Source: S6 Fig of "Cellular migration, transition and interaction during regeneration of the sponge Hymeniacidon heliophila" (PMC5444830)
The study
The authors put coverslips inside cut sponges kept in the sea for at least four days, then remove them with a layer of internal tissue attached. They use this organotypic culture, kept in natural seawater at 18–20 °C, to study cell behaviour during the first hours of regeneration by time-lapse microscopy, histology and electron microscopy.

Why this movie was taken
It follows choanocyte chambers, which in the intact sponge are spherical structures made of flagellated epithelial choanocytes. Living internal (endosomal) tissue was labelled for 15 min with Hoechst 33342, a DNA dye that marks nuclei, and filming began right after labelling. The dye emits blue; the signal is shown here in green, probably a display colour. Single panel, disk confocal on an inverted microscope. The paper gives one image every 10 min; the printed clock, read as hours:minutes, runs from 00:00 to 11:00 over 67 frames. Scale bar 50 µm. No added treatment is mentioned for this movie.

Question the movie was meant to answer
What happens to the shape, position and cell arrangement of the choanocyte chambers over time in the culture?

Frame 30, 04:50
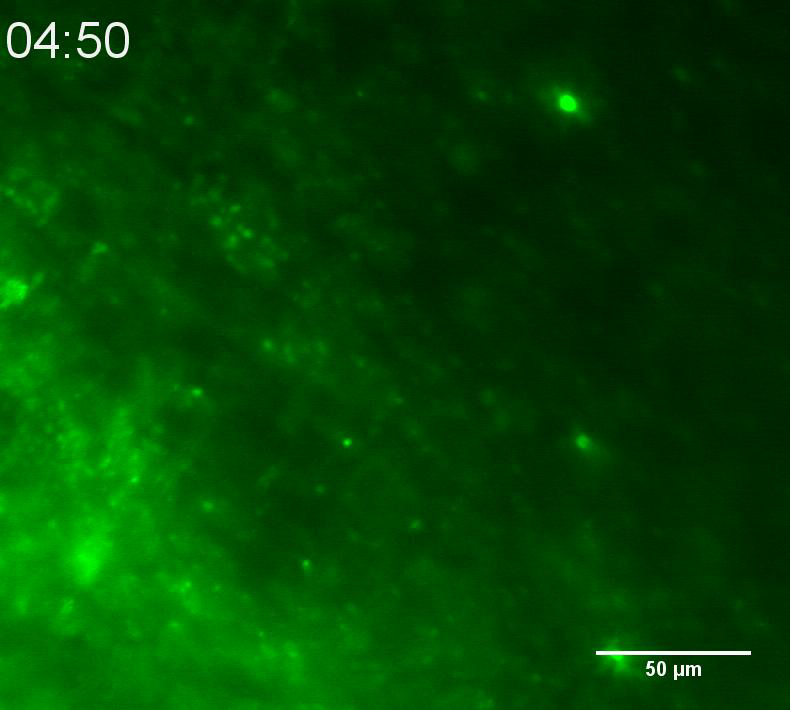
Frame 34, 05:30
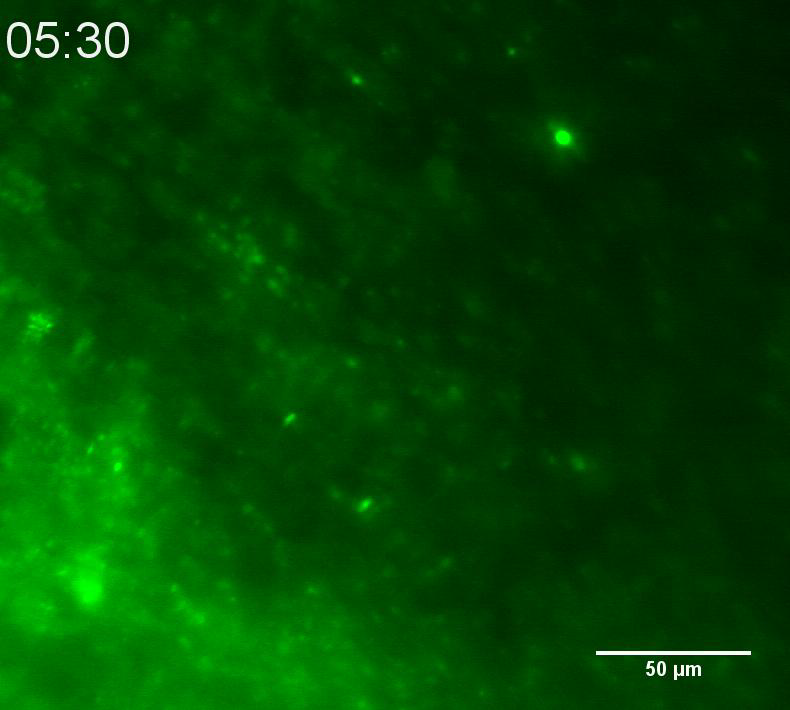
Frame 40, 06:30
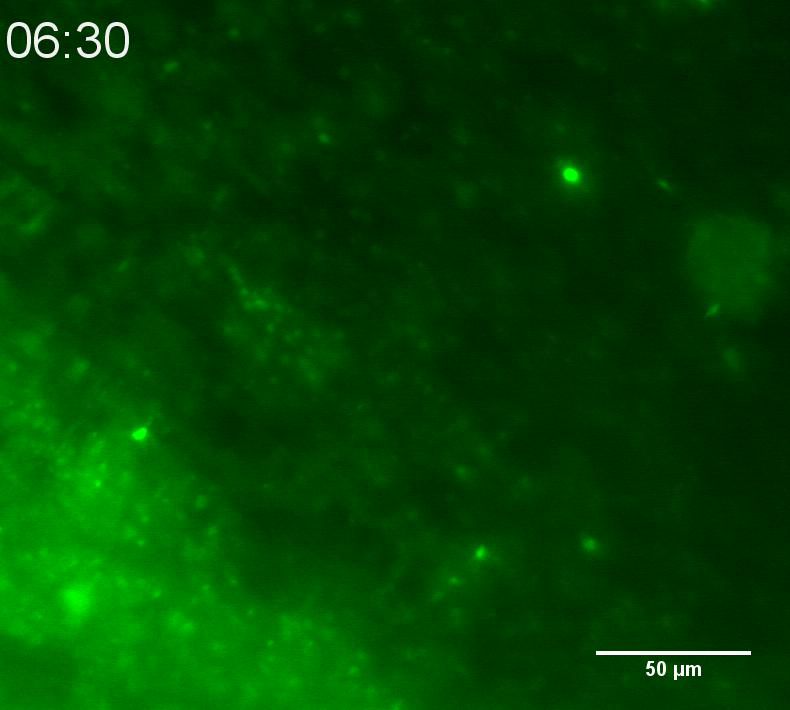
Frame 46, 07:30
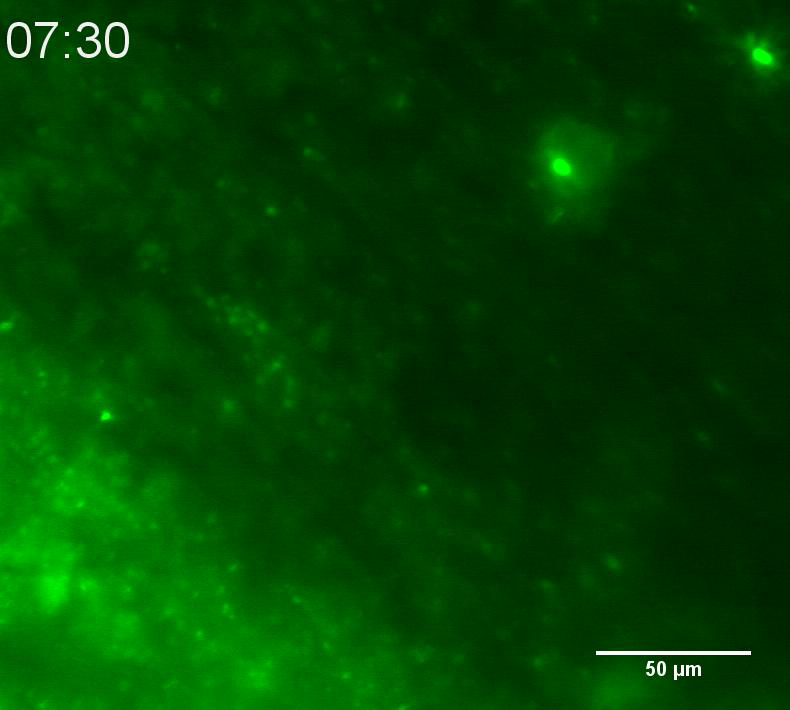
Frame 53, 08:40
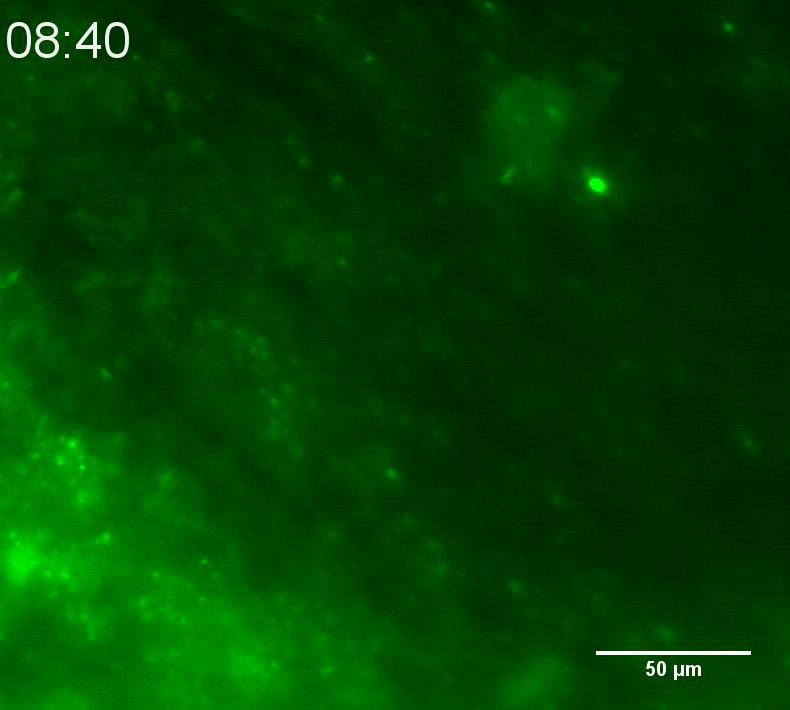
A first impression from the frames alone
A migrating cell makes a U-turn and retraces its track, and a second cell appears to follow and turn back too. From 05:30 to about 06:50 the bright body moves along the dense tissue's edge at just under 1 µm/min. It then returns until about 08:20, passing within a few µm of its earlier positions at a similar speed. A second bright cell lies roughly 15-20 µm behind it at 05:50 and 06:10. If matched correctly, that cell is heading back along nearly the same line at 06:50-07:30. The notes report the reversal, but not the reuse of the path or the possible second user. The deep bright patch moves much less, so tissue drift cannot explain a return of tens of µm. Inference: a physical guide such as a collagen tract, spicule edge or canal lining may constrain these cells, or they may respond to a cue whose direction changes. Identity across 10 min gaps is assumed, most weakly for the second cell.

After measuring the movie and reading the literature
A bright sponge cell turns back alone
In regenerating sponge tissue one brightly stained cell moved about 60 micrometres along the edge of a dense mass, turned round and came back along nearly the same axis; tissue drift does not explain it, but neither a track guiding it nor a second cell following it is shown.

Three things first. No image of fibres, spicules or canals exists for this field, so a physical guide cannot be tested. The test for a reused lane did not support it. The second cell could not be tracked reliably. What remains is one cell, in one recording, that turned round.

That cell is real. I followed it in 18 of 18 frames, from 34 to 51: 61 µm outward, then 70 µm back, at about 0.8 µm/min. It is large and granular on the way out, small and round at the turn, elongated on the return. Nothing similar is near the turn, and size and peak match on either side, so one cell is very likely. Two long steps on the outward leg are weaker links.

S9 turns out to be the same recording, wider and with a second focal plane. A basal nucleus there shifts only about 6 µm in three hours. Superficial tissue slides about 8 µm on the outward leg and 15 µm on the return. Drift adds to the return but cannot make the reversal.

Does it retrace its track? Against the coverslip, the median separation is 2.1 µm. Carried with local tissue, the later points are 5-11 µm apart; a poorly registered wider tissue frame gives a median of 10.3 µm. A cell keeping to the same axis with random sideways steps would come as close in 16% of simulations. A free direction is unlikely (P = 0.012), but the cell was chosen for turning back. A shared axis is enough. A dark band nearby is roughly parallel, yet the track mostly lies beside it.

The second spot is nearly lost at frames 40-41 and needs two jumps of 18-19 µm. Its distance from the first varies from 20 to 50 µm. Following and a joint turn are conjecture.

Such long reversals look uncommon but not unique: 3 of 27 far-ranging bright tracks in S9, including this one. The linker shortened this cell's own reversal, so the count is a rough lower estimate, and the other two were not checked by eye. There is no independent repeat in the five movies opened.

The paper shows this recording in Figs 10 and 12, both opened, and says nothing of this cell. It describes stochastic migrations and collagen tracts, and its own S3 tracks double back over short distances. Only one long measured excursion is added. Its cause is untested; one-minute imaging with transmitted light or collagen signal would decide.

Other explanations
1. A discrete guide (spicule, collagen tract, canal edge), about 15%. For: collagen tracts and aligned spicules are described elsewhere in such cultures; a dark oblique band lies near and roughly parallel to the path (by eye). Against: most of the track lies to one side of that band; the offset grows to 5-11 µm with moving tissue; the axis-only null is not rejected.
2. Two different cells on the two legs, about 10%. For: 10 min sampling, changing look, two long outward steps. Against: the look changes mainly on the outward leg, and area and peak match across the turn.
3. Passive carriage, under 5% as sole cause. Tissue motion is about 15 of 70 µm on the return and does not account for the outward leg. It does contribute: cell and tissue steps correlate at r = 0.36 along the axis.
4. A shared cue or a follower, under 10%. For: if linked through f40-41, Q turns in the same interval as P and leaves by a nearby lane. Against: the linkage is unreliable, separation is not constant, and both show a shared local jolt at f44-45.
5. Focus change: alters apparent size, cannot make 60 µm of lateral travel.

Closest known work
Nearest: PMC5444830 (source, opened): same field; stochastic single-cell migration, streams, collagen tracts; author tracks in S3 double back over short distances. What is left as new is only one measured long out-and-back excursion (61 and 70 µm), unremarked by the authors.
PMC13582140 (opened, passages only): later work on the same species, collective streams toward clusters; no single-cell reversal in the passages returned.
PMC8956187 (abstract read in search; text search for reversal and path terms gave no match): single cells remodel fibres into self-reinforcing guidance cues; related to a reused path, but not sponge, and fibres were studied directly.
PMC4358696, PMC4556153 (search openings only): sponge regeneration cell kinetics and cell sources; no tracks mentioned there.
The search covered open PubMed Central titles and abstracts only, so older sponge cell-tracking work may be missed.

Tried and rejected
Stage or tissue drift as the cause: rejected. Spliced or repeated frames: none in f34-51; frame differences are smooth, with jumps only around f11-14. Wider view to the left in S9: not available, left edges nearly coincide. Automatic linking: the first version did not recover P's turn and was discarded; one run crashed part-way after its null tests had printed; the stricter one follows P from about f37 on, joins wrong points before that, and shortens its reversal to 20 µm, just at the cut-off. The linker therefore undercounts reversals, and 3 of 27 is a rough lower estimate. The wide 'corridor' drift gave the worst retracing (median 10.3 µm); it is reported although its registration is poor.

